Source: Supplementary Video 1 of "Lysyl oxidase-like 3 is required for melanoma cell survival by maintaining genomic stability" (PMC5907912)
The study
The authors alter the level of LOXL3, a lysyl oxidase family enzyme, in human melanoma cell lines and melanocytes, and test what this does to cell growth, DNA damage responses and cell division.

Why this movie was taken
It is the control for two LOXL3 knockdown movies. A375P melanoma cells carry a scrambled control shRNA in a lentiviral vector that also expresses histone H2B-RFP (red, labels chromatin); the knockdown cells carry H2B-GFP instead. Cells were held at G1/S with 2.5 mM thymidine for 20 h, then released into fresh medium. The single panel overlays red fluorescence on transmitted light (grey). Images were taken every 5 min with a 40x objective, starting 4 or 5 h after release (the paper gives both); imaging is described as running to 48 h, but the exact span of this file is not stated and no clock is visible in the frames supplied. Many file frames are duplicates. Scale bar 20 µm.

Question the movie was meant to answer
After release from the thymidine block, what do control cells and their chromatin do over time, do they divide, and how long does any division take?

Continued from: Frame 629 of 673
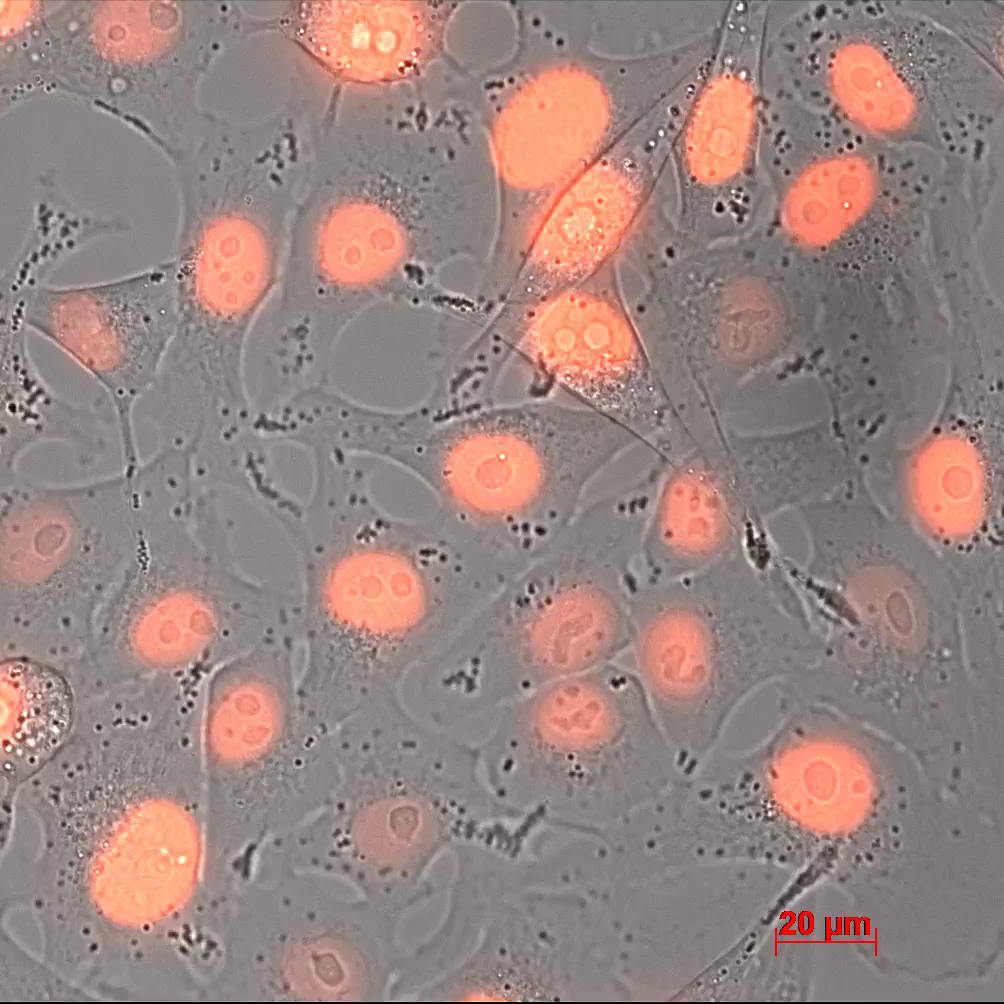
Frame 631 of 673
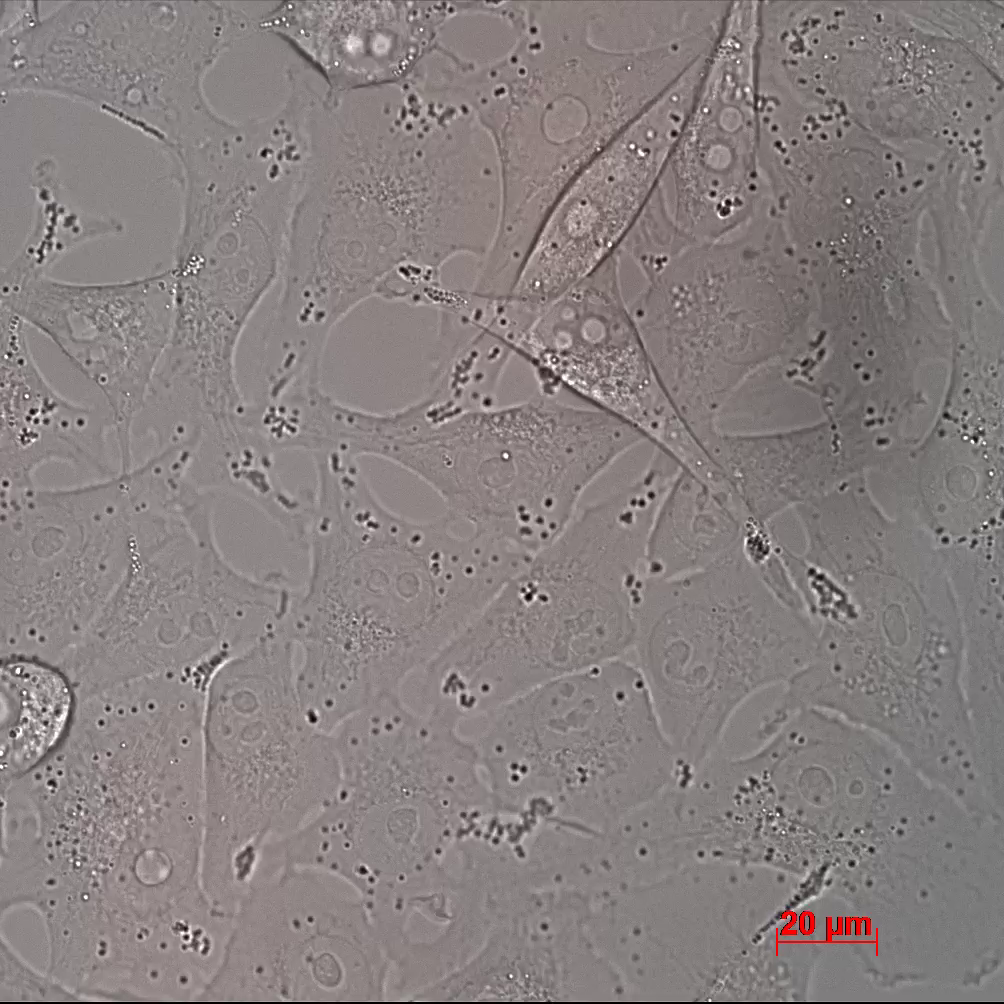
The control cells remain in interphase and have not lost their chromatin, although H2B-RFP disappears from every nucleus at once within two file frames. Histones in nucleosomes turn over slowly, and cells would not shed them in unison, so a missed fluorescence exposure or a switched-off lamp is far more likely than protein loss. Stepwise bleaching is possible but would usually be gradual.

Transmitted light supports this: nucleoli stay in nearly the same places, including the pair in the uppermost cell, the large ones in the overlapping elongated cells and the branched ones in recent daughters. Spread cells keep their borders, and no cell newly rounds up or furrows. The elongated cells show only small changes in outline, as expected for slow migration.

Without H2B-RFP, chromosome condensation and segregation cannot be followed directly. The rounded cell cut off at the left edge therefore cannot be staged.

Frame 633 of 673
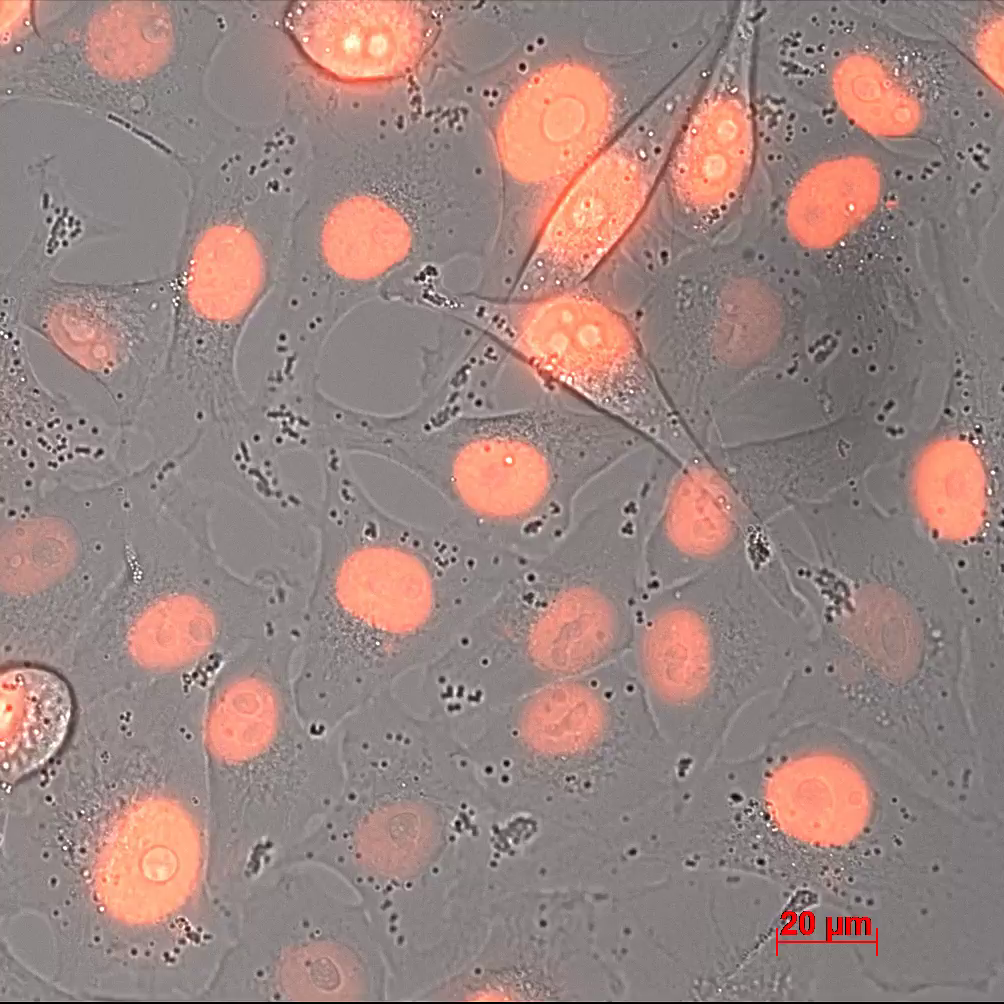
The control cells kept their chromatin throughout and remain mostly in interphase. H2B-RFP is back in every visible nucleus within one or two file frames, far too fast for new histone to be made, folded and loaded into nucleosomes, so the dropout was a missed exposure. The return also rules out the stepwise bleaching I had left open. Weakly labelled nuclei are still weak beside bright ones, as expected if transgene expression differs stably between cells.

The spread cells have smooth, oval, nucleolated nuclei. Those of recent daughters, with branched nucleoli, look intact, with no obvious bridges, and no plate or separating chromatids is visible. The overlapping elongated cells shift only slightly, and nearby lamella edges are redrawn, consistent with continued slow migration.

The rounded cell at the left edge holds a small, bright patch of H2B-RFP in granular cytoplasm. It could be entering mitosis, but too much lies outside the field to tell condensed chromosomes from a rounded interphase nucleus.

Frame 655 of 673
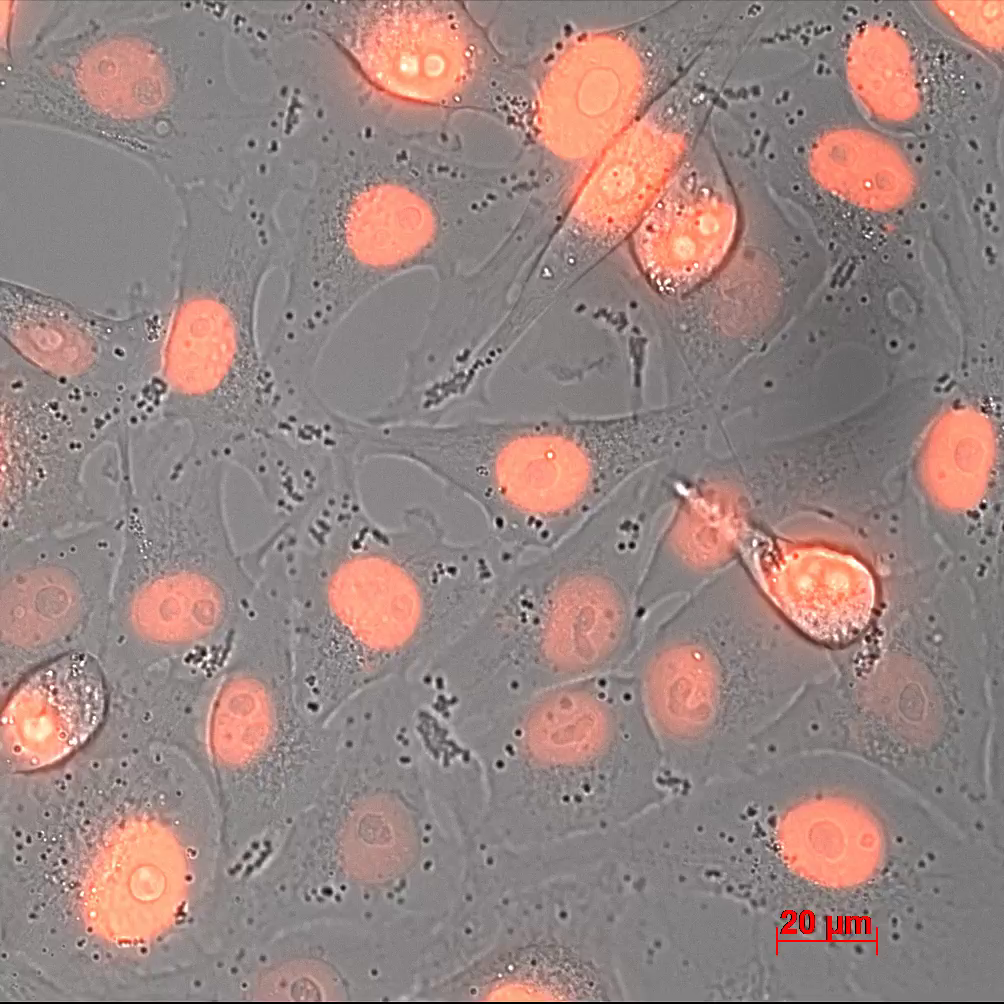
The control cells stay in interphase and mainly migrate; none forms a plate or splits over these 22 file frames (at most about 110 min at 5 min each).

The bright central cell barely moves until 637, then carries its nucleus about 70 µm along its leading process and over a neighbour's nucleus. Its rear draws out into a thin tail by 648-651, then shortens to a stub by 655 as the body compacts. The leading process was already in place, so front traction and actomyosin contraction probably pulled the nucleus forward until rear adhesions gave way.

The right-hand overlapping cell loses its long upper process and rounds beside its partner. Both compacted cells keep their nucleoli, so they are not visibly in mitosis, though late G2 cannot be excluded.

The left-edge rounded cell, moving into view, has a nucleus with a distinct nucleolus, so the mitotic entry I considered at 633 is unlikely. Recent daughters remain spread, with branched nucleoli.

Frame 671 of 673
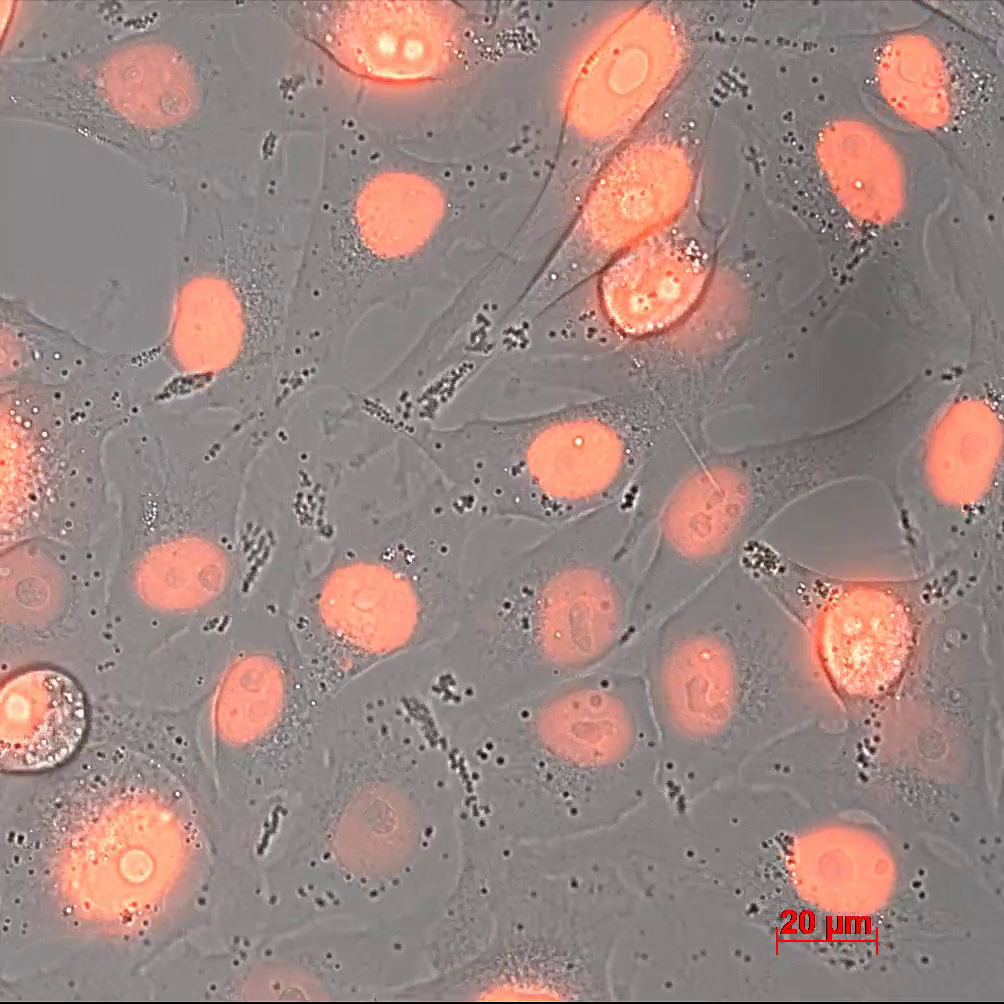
The control cells end the movie in interphase; none forms a plate or splits over these 16 file frames (at most about 80 min at 5 min each).

The bright central cell completes its migration step: its tail is drawn in by 658, leaving a compact body, and from 660 it re-spreads into an angular shape with a new lower corner as its nucleus moves about 15 µm farther. New adhesions are probably replacing those lost at the rear. Its nucleoli persist, so compaction was locomotion, weakening the late-G2 alternative. The compact overlapping cell works its way round to the lower flank of its partner, mostly after 665, lying partly over a pale neighbour's nucleus and also still nucleolated.

The left-edge cell becomes nearly spherical yet retains a nucleolus. I called mitotic entry unlikely, but pre-mitotic rounding remains possible and the movie stops too soon to tell.

Overall, the control cells divide in clusters, mostly within about 50 to 100 nominal minutes, and return to spread interphase, although the timing depends on the uncertain frame interval.

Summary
A375P control cells recover from the thymidine block, divide two ways and return to spread interphase. Removing thymidine should restore balanced nucleotides, so stalled forks can finish S phase and cells can pass through G2. Dividing cells round up as adhesions shrink, H2B-RFP chromatin condenses and aligns, and the two sets separate before a furrow splits the cell. Daughters then flatten while nuclei smooth out and nucleoli re-form, though two stay rounded for longer before attaching. About 26 divisions are visible, clustered near file frames 50-165, 263-335 and 487-597, with long lulls in which cells mainly migrate, carrying nuclei forward and drawing in rear tails. Nuclei followed from one division to the next mostly take about 190 to 280 file frames, so the clusters are successive cycles with synchrony fading; one pair of twins took about 228 and 477. About 11 nuclei at the start become more than 20, though cells also cross the field edge.

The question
The movie answers partly. It clearly shows that control cells divide: plates and separating chromatin at 315, with earlier divisions at 51-165 and later ones at 545-595, and no obvious bridges or prolonged arrest. From a nucleolated interphase nucleus to two cells mostly takes about 8 to 20 file frames. The clock is uncertain. The file appears to hold about 281 distinct images, one per 2.4 file frames. At 5 min per image, traced cycles would last only 6.5 to 10 h, too short beside the 13 to 15 h mean measured in A375 [PMC8167853]. If the file spans the stated imaging to 48 h, each file frame is about 4 min, cycles last about 12 to 18 h and division about 30 to 80 min; values at 5 min per file frame would then be about a quarter too long. H2B-RFP cannot show S phase, G2 or checkpoint activity, and a few cells were never seen to divide. The knockdown comparison needs the other movies.

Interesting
First, one giant cell stays undivided from the first frame until it leaves near 600, while its neighbours pass through up to three divisions. Its nucleus grows from about 260 to 870 µm² in outline by 445. It could be polyploid, senescent or held in G2. I am sure it enlarged, not why. Measure DNA content, FUCCI state and senescence markers in tracked cells.

Second, several cells round up yet keep nucleoli, and some re-spread without dividing (bottom cell, 315-377). This may reflect turnover of adhesions during migration rather than mitosis; fairly sure. Image paxillin and a Cdk1 activity sensor, with and without a ROCK inhibitor.

Third, small H2B-RFP bodies appear beside some nuclei. One separates from an upper-right interphase nucleus between 255 and 271 and persists to about 400, so it probably formed by nuclear blebbing rather than at mitosis; another lies beside a new daughter's nucleus from 345 to about 385 and could be a micronucleus. Moderate and low confidence, respectively. Stain lamin, centromeres and γH2AX, and compare unblocked cells to separate thymidine effects from the line's own instability.

